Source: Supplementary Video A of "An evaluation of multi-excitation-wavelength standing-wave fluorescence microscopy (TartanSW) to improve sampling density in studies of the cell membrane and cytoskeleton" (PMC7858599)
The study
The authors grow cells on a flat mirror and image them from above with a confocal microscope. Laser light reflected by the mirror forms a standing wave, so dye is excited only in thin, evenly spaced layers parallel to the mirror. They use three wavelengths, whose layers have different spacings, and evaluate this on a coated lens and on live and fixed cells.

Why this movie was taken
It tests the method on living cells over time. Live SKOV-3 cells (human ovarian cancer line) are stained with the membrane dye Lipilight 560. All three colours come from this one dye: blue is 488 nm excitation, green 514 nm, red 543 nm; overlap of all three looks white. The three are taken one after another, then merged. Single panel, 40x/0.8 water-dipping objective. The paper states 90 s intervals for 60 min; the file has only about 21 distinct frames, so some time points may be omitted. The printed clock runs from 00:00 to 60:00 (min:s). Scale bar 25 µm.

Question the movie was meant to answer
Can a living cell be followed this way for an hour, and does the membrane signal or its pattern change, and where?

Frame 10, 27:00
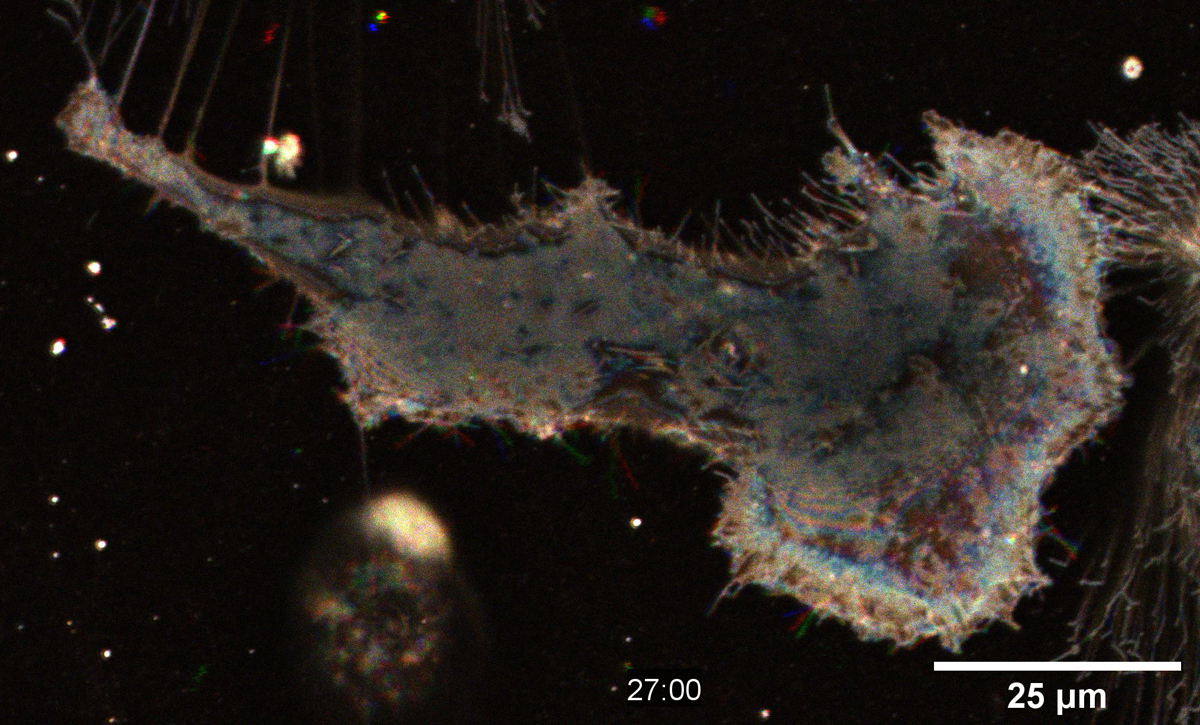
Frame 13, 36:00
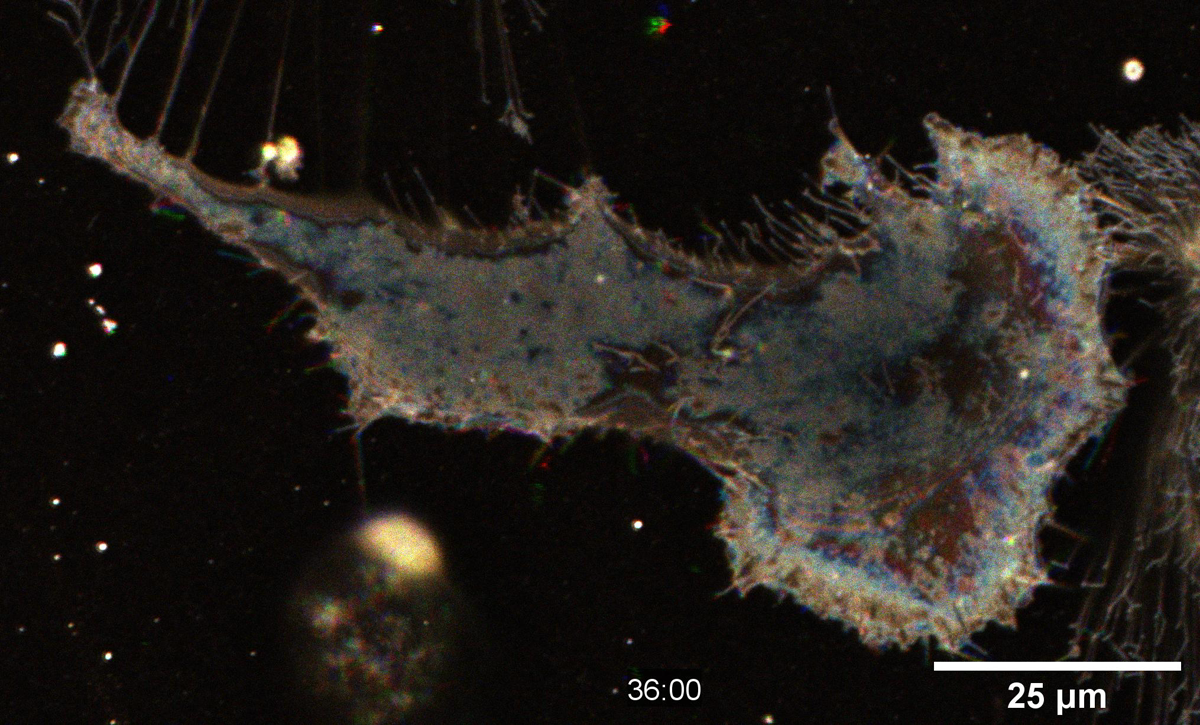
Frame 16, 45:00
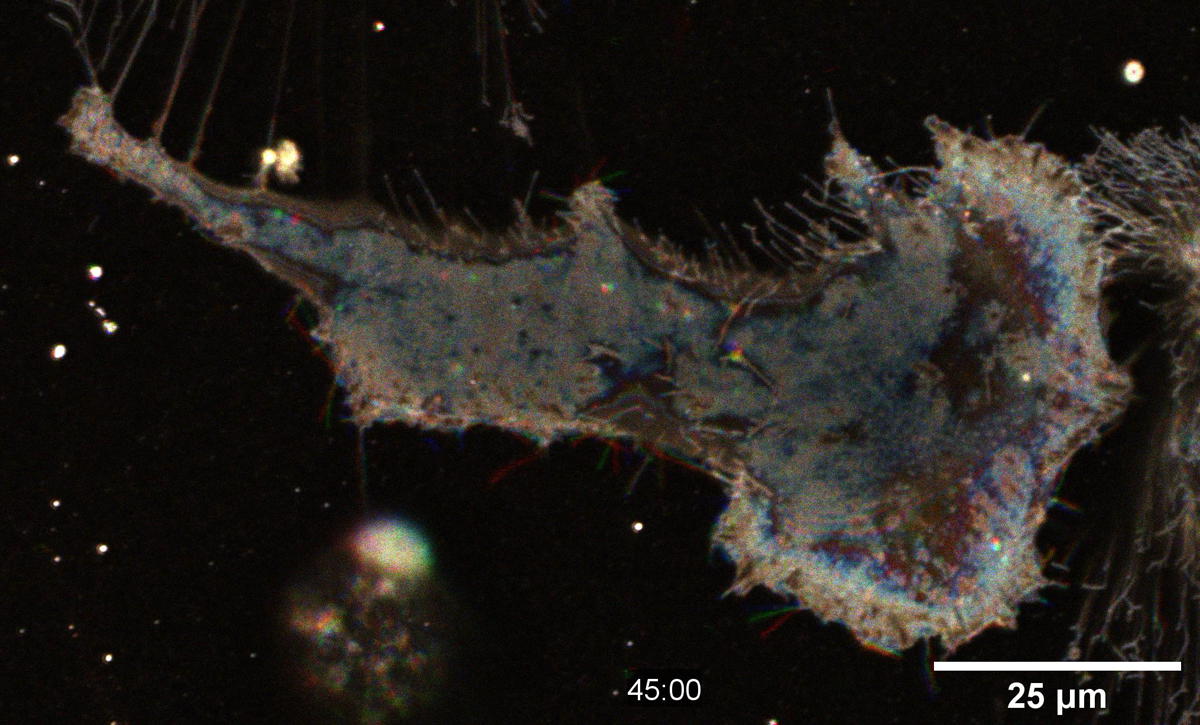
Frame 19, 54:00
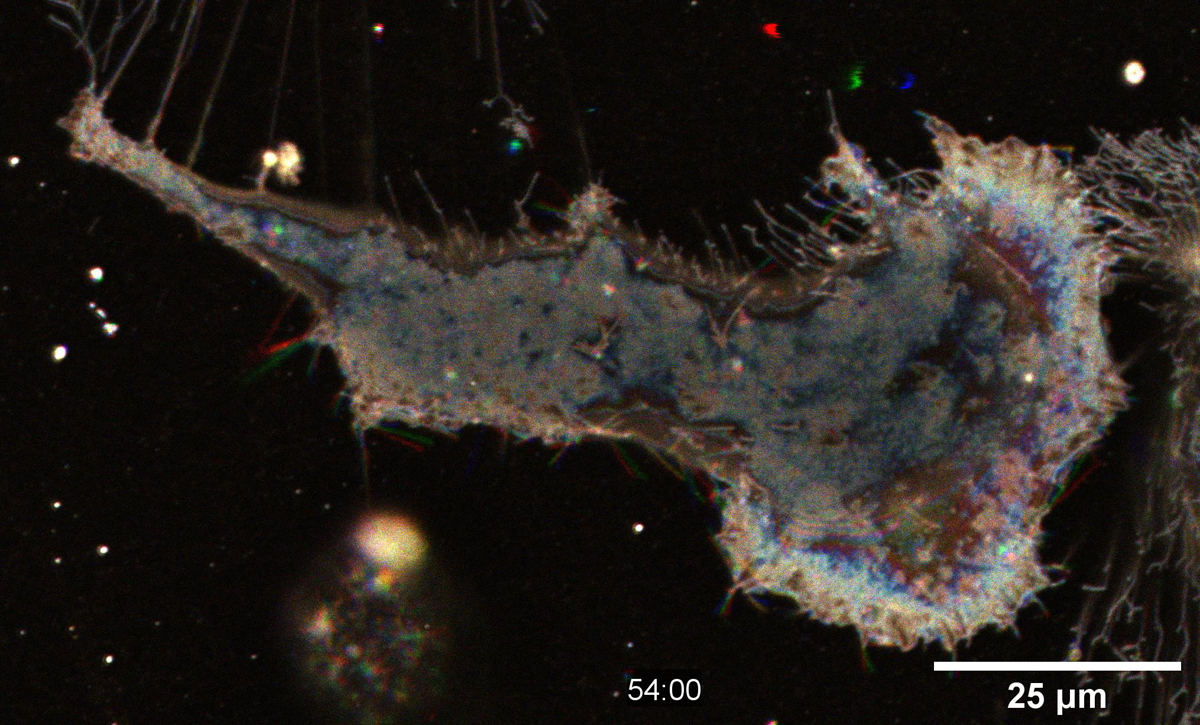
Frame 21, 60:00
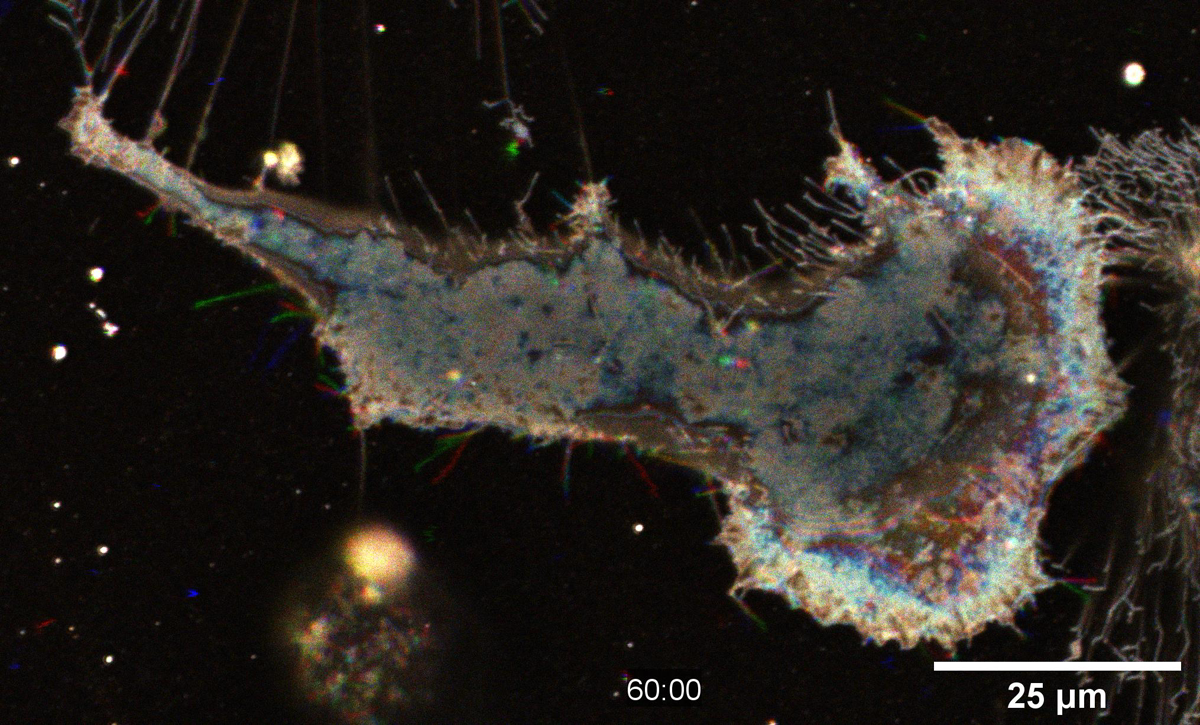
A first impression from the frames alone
A moving front splits the waist gap and isolates a pocket that shrinks into a branched fold and disappears. Seen: even-toned membrane enters the gap, separates a small upper pocket from the lower dark arc by about 48:00-51:00, and the pocket becomes a branched fold at 54:00, thins at 57:00 and is almost gone at 60:00. The sharp edge and ordered sequence look like a spreading contact or separation front that traps liquid or surplus membrane, followed by drainage or absorption. Known: adhesion fronts on soft membranes can trap pockets in this way. Whether drainage, endocytosis or actin tension removes the fold here is a guess.

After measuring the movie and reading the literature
Dark cell gap is mostly a shifting height contour
In one cancer cell, a dark patch at the waist seems to be split and erased by an advancing front, but its blue signal recovers while red stays dim, so it is best read as a membrane height contour shifting, and not as a trapped pocket that folds up and disappears.

In this method stained membrane is visible only at certain heights above a mirror, so a dark patch need not be a hole. The first reader saw a dark gap at one cell's waist being filled, split into a pocket and an arc, and emptied through a branched fold. No test here can show fluid or adhesion: there is no z-stack, no second label, and the only other movie shows actin. Everything below rests on one event in one cell.

The first part holds. Between 45 and 48 min even-toned membrane appears across the gap, isolating an upper spot from a lower arc, which moves about 2.4 um toward the free edge by 60 min. Drift is too small to explain this.

The second part does not. Filaments lie in the gap from the start, and at 54 min the dark spot and the Y-shaped filament sit side by side. Nor does the pocket vanish: its blue dark area falls twelve-fold, its red only from 5.6 to 4.2 um2.

That difference is the main clue. In six of six frames from 45 to 60 min, blue is darkest nearest the free edge and red furthest in. From 51 to 60 min red darkness extends past blue on both side walls, in opposite directions, so this is not a lateral colour shift. In the bridge, red dimmed while blue brightened. A surface crossing a standing-wave node gives this order, and a node above the mirror fits better than contact with it; the paper's lens calibration shows the same separation.

Several results weaken it. A column test at the upper edge found no order. The edge-normal test agreed at other rims in 18 of 24 site-frames, but by only a few pixels, with one reversed. The right arc shows no clear separation, and dim spots elsewhere are red-selective. Sequential scanning contributes: offset rises with front speed (r=0.65), though 7.4 px remains at zero speed.

I therefore commit, at about 0.65, to a shifting height contour. That the bridge moved away from the mirror is an inference; which surface moved, and why, is untested.

The paper mentions only edge brightening and possible restructuring and warns that topology was not reliably readable; its figures do not show the event. Moving standing-wave contours are known in red cells, and moving interference fronts under adherent cells are known too. What is left is a single modest case of a known kind.

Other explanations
Adhesion front trapping liquid, then drainage (first reader), about 0.08. For: a boundary moves and isolates a patch. Against: the pocket stays dark in red, the fold pre-exists, and colour order (if a node above the mirror) implies motion away from the mirror. The decisive tests (fluid-phase dye, z-stack) cannot be run here.
Sequential-channel delay on a moving edge, as the sole cause, about 0.07; as a contributor, likely. For: B-R offset correlates with step velocity over 10 steps (r=0.65, slope 0.34 of a step), and fast filopodia are coloured. Against: 7.4 px remains at zero velocity in that fit, and the bridge stayed dim in red for 12 min (48-60 min), four frame intervals.
Ventral lifting versus dorsal-surface or thickness change: sub-cases of the main reading, not separable; ventral lifting about 0.2.
Focus or stage drift, about 0.05. For: image drift and loss of lamella rings early. Against: drift under 2 px in the event, grey references within a few percent, debris spot size steady.
Dye accumulation, or channel-wise display stretch ('Auto' contrast), about 0.08. For: mean signal rises; contrast was auto-adjusted; red-selective dim spots exist elsewhere. Against: values are background-subtracted and normalised to neighbours, and red moved opposite to blue locally.
Membrane removal by endocytosis or actin tension: not testable.

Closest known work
Nearest: PMC5905920 (opened, passages): time-lapse standing-wave fluorescence contours following red-cell membrane deformation. Same: moving fringes report changing membrane height. Differs: one wavelength, red cells, no adherent waist edge.
PMC4258645 (opened, passages): single-wavelength standing-wave contour mapping of red cells, dark node at mirror contact. Same principle, no time-lapse of an adherent cell.
PMC7858599 (opened): same movie and colour-order principle; event not mentioned.
PMC3206032 (opened, passages): ventral F-actin/integrin waves seen as moving interference-reflection fronts, actin waves about 1.6 um/min. Same: moving interference front under an adherent cell. Differs: membrane comes closer there; here up to about 0.3 um/min and inferred away; no actin label.
PMC10570291 (opened, passages): live interferometric membrane height mapping; no such front in the passages read.
Left as new: only one instance of a colour-ordered contour shifting at the waist of an adherent SKOV-3 cell. A search for trapped pockets at adhesion fronts returned no matching cell case.

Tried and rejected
Summed green+blue gap area: components merge and split with filaments; replaced by per-channel areas. Column test on the upper edge: no consistent order, against or neutral. Edge-normal test: few usable troughs at the lower waist (4 points, all red inward, over 3 frames) because filaments break the edge profile, none at the right arc; weak agreement at four other rims, one reversed site-frame (left upper rim, 51 min, 19 of 23 points reversed). Velocity regression: shows channel delay does contribute. Node-number fit: first and second node not separated. Ridge length: no orderly pocket-to-fold conversion. Focus proxy: changes early, flat from about 30 min.

